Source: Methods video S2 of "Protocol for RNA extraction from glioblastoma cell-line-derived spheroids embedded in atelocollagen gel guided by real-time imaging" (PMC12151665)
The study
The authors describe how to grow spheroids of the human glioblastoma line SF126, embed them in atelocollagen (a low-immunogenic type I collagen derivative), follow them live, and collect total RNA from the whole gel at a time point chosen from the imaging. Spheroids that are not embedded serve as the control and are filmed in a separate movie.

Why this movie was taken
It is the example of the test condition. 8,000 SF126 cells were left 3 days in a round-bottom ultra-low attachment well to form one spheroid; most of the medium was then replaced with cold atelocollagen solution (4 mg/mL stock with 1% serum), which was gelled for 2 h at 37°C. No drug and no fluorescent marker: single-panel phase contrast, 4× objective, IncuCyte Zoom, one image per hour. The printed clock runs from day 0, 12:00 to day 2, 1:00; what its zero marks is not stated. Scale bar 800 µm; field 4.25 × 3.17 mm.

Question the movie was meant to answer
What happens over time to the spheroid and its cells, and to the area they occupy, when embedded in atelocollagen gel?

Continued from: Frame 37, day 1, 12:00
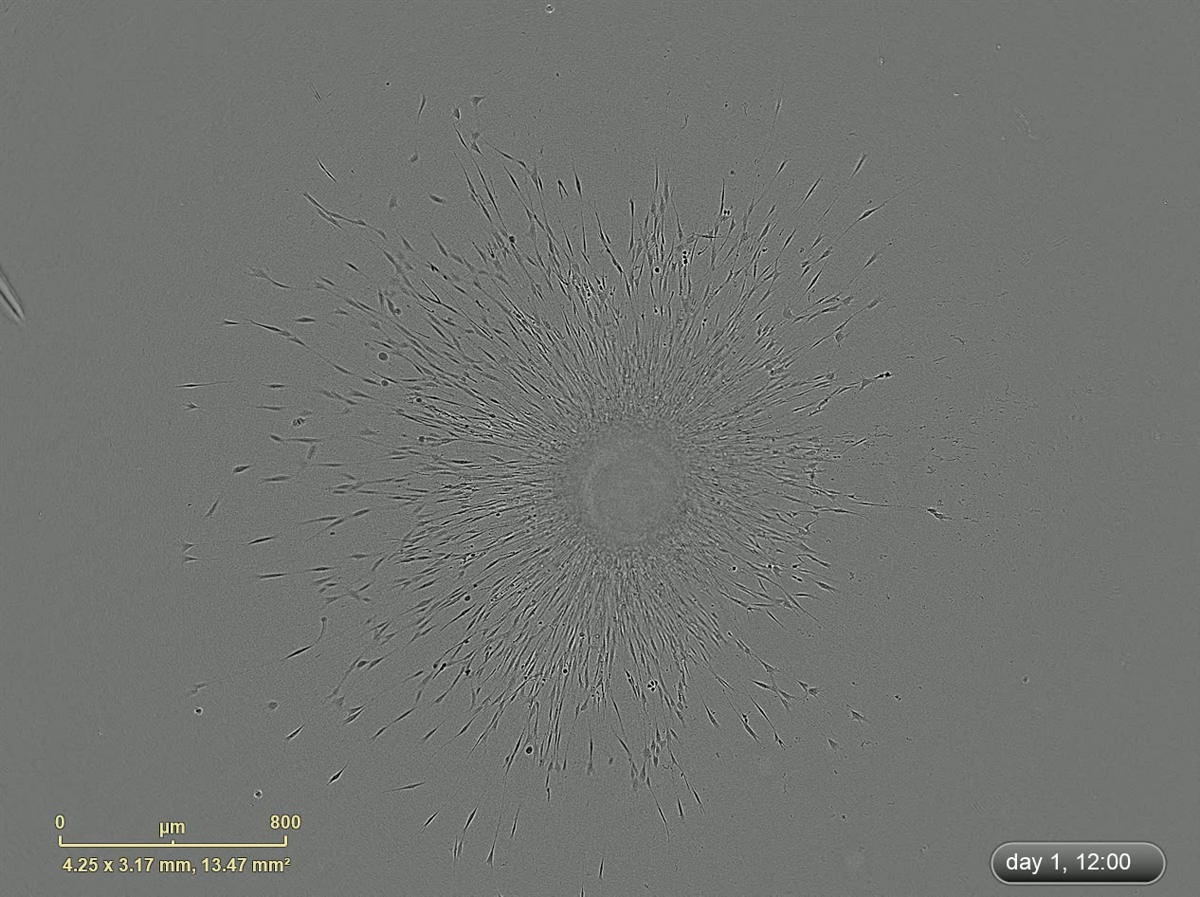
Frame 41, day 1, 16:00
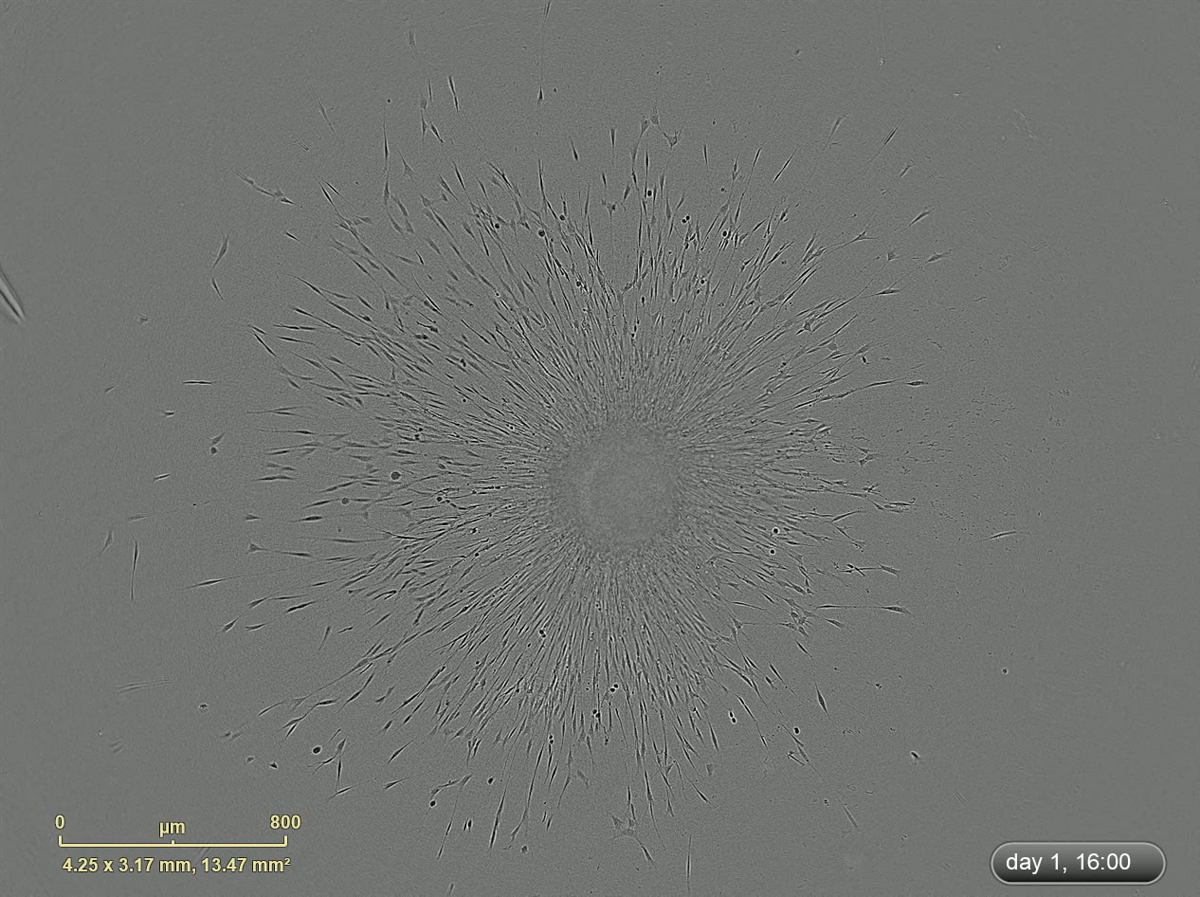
The SF126 cells keep invading, and the lagging flank is extending while still pulling the gel inward. Its leading cell moves outward by about 245 µm, or 60 µm/h, to nearly 1,100 µm from the core edge, and several fronts behind it now lie about 700–800 µm out. Particles beyond this flank meanwhile shift about 80 µm toward the core, so these cells probably cover more matrix than their displacement in the field suggests. This flank's delay therefore does not reflect an inability to move; incoming matrix could explain much of it.

An invading cell very probably divides ahead of the spheroid's top. The round body at the border is replaced at 13:00 by two thin bodies lying side by side; by 14:00 they stretch out in line, and by 15:00 they are two separate cells, one heading out and the other back toward the core. On the best-invaded side, the spindles are packed farther out and scattered cells lie about 1,600 µm from the core edge, although at least one outlier has stalled. Where the two touching bodies sat on the lagging flank, an elongated cell now extends outward; this favours division over fragmentation, though its lineage is uncertain. The core shows no clear size change, and its softer outline could be focus.

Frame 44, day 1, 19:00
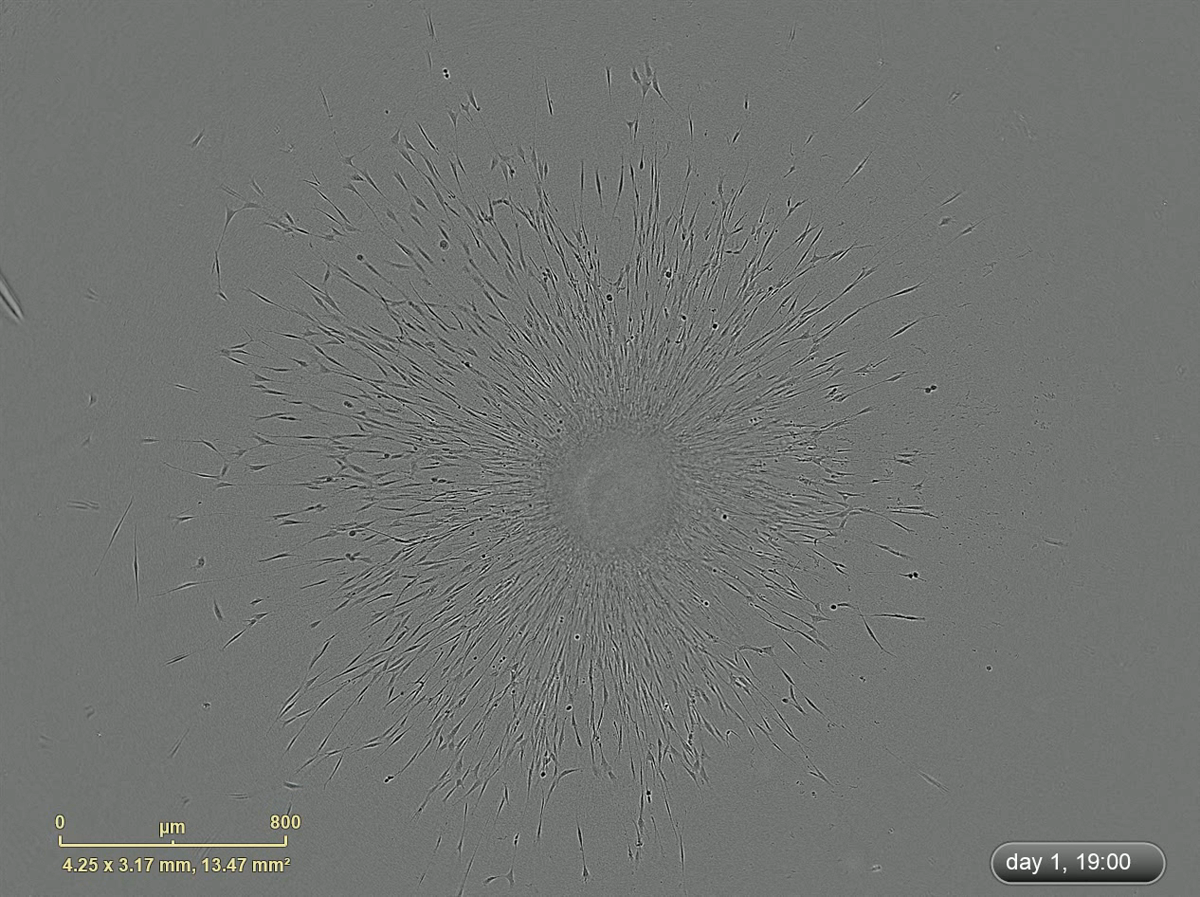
The SF126 cells keep invading the collagen without an overall slowdown, though individual leaders now differ widely. On the once-lagging flank, the farthest cell advances by about 165 µm, or 55 µm/h, to roughly 1,250 µm from the core edge, while a front cell behind it gains only about 55 µm. A particle beyond this flank moves about as far toward the core, while a mark at the field's edge stays fixed, so traction on the gel, not drift, remains the best explanation. Inward-moving matrix may hide some of the slow cell's progress.

Two other leaders on this flank extend as spindles until 18:00, then each appears as two compact, touching bodies at 19:00; a similar pair forms ahead of the spheroid's top. Division is the likelier reading, which would mean that invading cells still cycle, although early fragmentation remains possible. Farther out, some cells are branched or lie across the radial direction, and one outlier remains stalled, probably because guidance weakens there. The core shows no clear size change.

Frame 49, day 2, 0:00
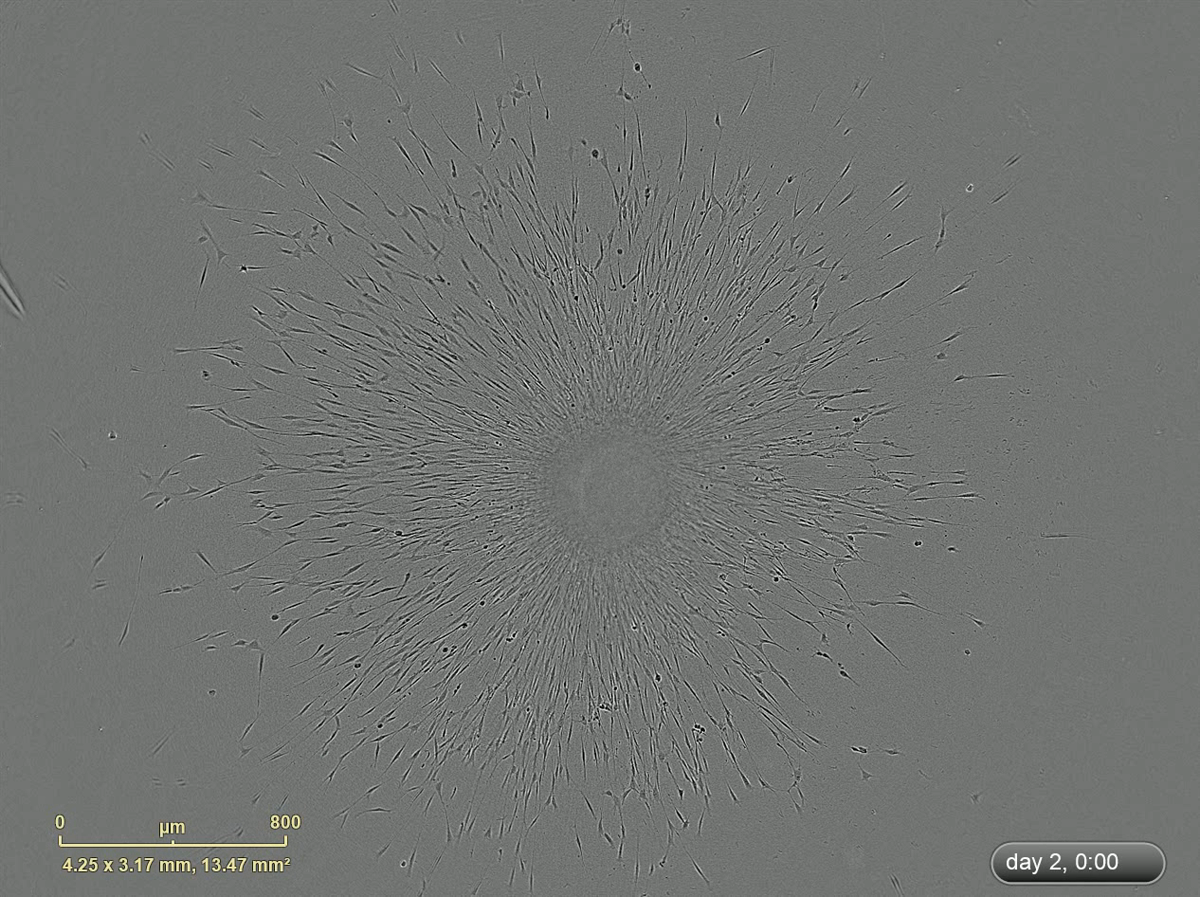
The SF126 cells keep invading the collagen, and the invaded zone becomes more nearly round as the once-lagging flank fills in. Its main front advances roughly 150–200 µm, or 30–40 µm/h, to about 1,050–1,200 µm from the core edge. That is slower than the earlier leaders there, though not every cell can be followed. The flank's farthest cell gains almost no ground. A particle beyond the front shifts about 80 µm toward the core, so traction on the gel probably persists, and this cell may be advancing through the matrix without gaining distance.

Both pairs of touching bodies on this flank prove very probably to be dividing cells. By 20:00 each pair has stretched into two spindles in line, and by 21:00 the two members have drawn apart, the outer one of one pair then moving on outward at about 70 µm/h. Dying fragments would not re-elongate and migrate, so the invaders probably pause briefly to divide and then resume, although unmarked chromosomes leave mitosis itself unseen. A few clusters of small, compact bodies below the core could be dividing or dying cells. The spindles behind the front remain radially aligned and densely spread, while distant outliers vary in orientation. The core shows no clear size change.

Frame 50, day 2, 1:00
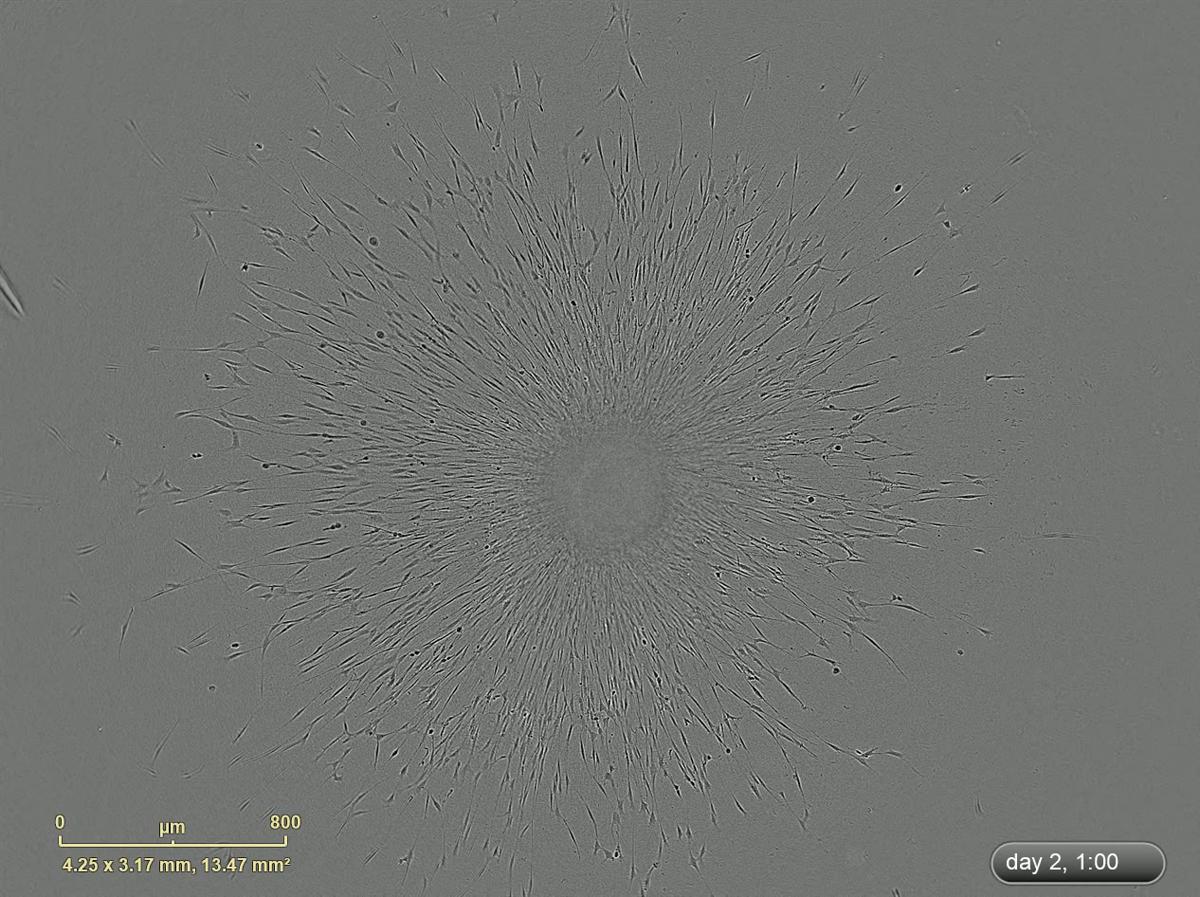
The SF126 cells are still invading at the last frame, with no sign of a plateau. In this hour one outlying cell on the once-lagging flank moves outward by roughly 60–100 µm, and another on the opposite side shifts by a similar amount, while the main fronts gain only a few tens of µm and the farthest cell on the once-lagging flank barely gains ground.

Several conspicuous round cells from the previous hour are gone, new ones stand among the spindles, and the compact clusters below the core no longer stand out in place. Such rapid turnover favours mitotic rounding over death, though phase contrast cannot exclude some deaths.

Over 37 h, the spheroid has become a nearly round, radially aligned cloud of mostly separate cells, while its core shows no clear size change. Migration along traction-tensed collagen probably drives this spread, with division helping to fill in behind. The true invaded area exceeds what this field contains.

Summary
The SF126 cells leave the spheroid and migrate mostly singly through collagen while hauling that collagen toward themselves. The ball is smooth at day 0, 0:00, bears protrusions by 3:00, and by 12:00 spindle-shaped cells surround a dense core 450–500 µm across, less on one flank. Leaders steadily move out at about 40–70 µm/h, too fast for division alone, and by day 1, 2:00 the farthest lies nearly 1,300 µm from the core edge. Followers fill in behind as a radially aligned corona that loosens as cells separate. Throughout, gel particles slide toward the core, beyond the lagging flank at about 26 µm/h at first and 16–18 µm/h late, and at first about 12 µm/h on the opposite side, probably because cells pull through integrins and actomyosin. Invading cells also round up and become two: probably at the far front around day 1, 4:00–6:00, and most clearly on the once-lagging flank at day 1, 19:00–21:00. Cells reach the field border at day 1, 9:00. By day 2, 1:00 the invaded zone is nearly round and still expanding. The core keeps roughly its size, and its outline softens, which could partly be focus.

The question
Embedded SF126 cells disperse as elongated, mostly separate cells around a persistent core, and the area they occupy keeps growing. The main cloud, core included, covers about 0.2 mm² at day 0, 0:00, 0.8 at 12:00, 2.3 at day 1, 2:00, 3.4 at day 1, 9:00, 5.0 at day 1, 19:00 and 5.8 at day 2, 1:00. That is about sevenfold in the last 37 h, excluding outliers, with the mean front slowing modestly late on. The final area is a minimum, because cells leave the field from day 1, 9:00. The non-embedded control stays a compact ball near 0.2 mm² with no outgrowth over 36 h, so embedding is associated with dispersal. One spheroid of each kind cannot separate collagen adhesion from other effects of embedding, and neither movie shows viability or gene expression.

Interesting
First, the gel flows in unevenly. Beyond the lagging flank it slides about 800 µm inward over 37 h, while the core moves only about 170 µm, and away from that flank, so core displacement cannot explain it. The shift hardly falls with distance over several hundred µm, so the gel there may have come loose and be dragged as a sheet. Incoming matrix could explain much of this flank's lag. Glioblastoma spheroids contract collagen in other work (PMC7192581), and surface tension can contribute before cells migrate (PMC11069407). I am confident of the movement, less of its cause; beads throughout the gel, with and without blebbistatin, would test it.

Second, leaders round up, become touching pairs, and within two hours are two migrating spindles, suggesting that migration and division alternate in the same cells. I am fairly sure; H2B-GFP, a FUCCI reporter and a death dye, imaged every 5–10 minutes, would test it.

Third, the core keeps its projected size while many cells leave. Division could replace them, or the core could loosen or flatten. I am fairly sure of the observation but not the explanation; confocal nuclear counts and EdU labelling would separate these.

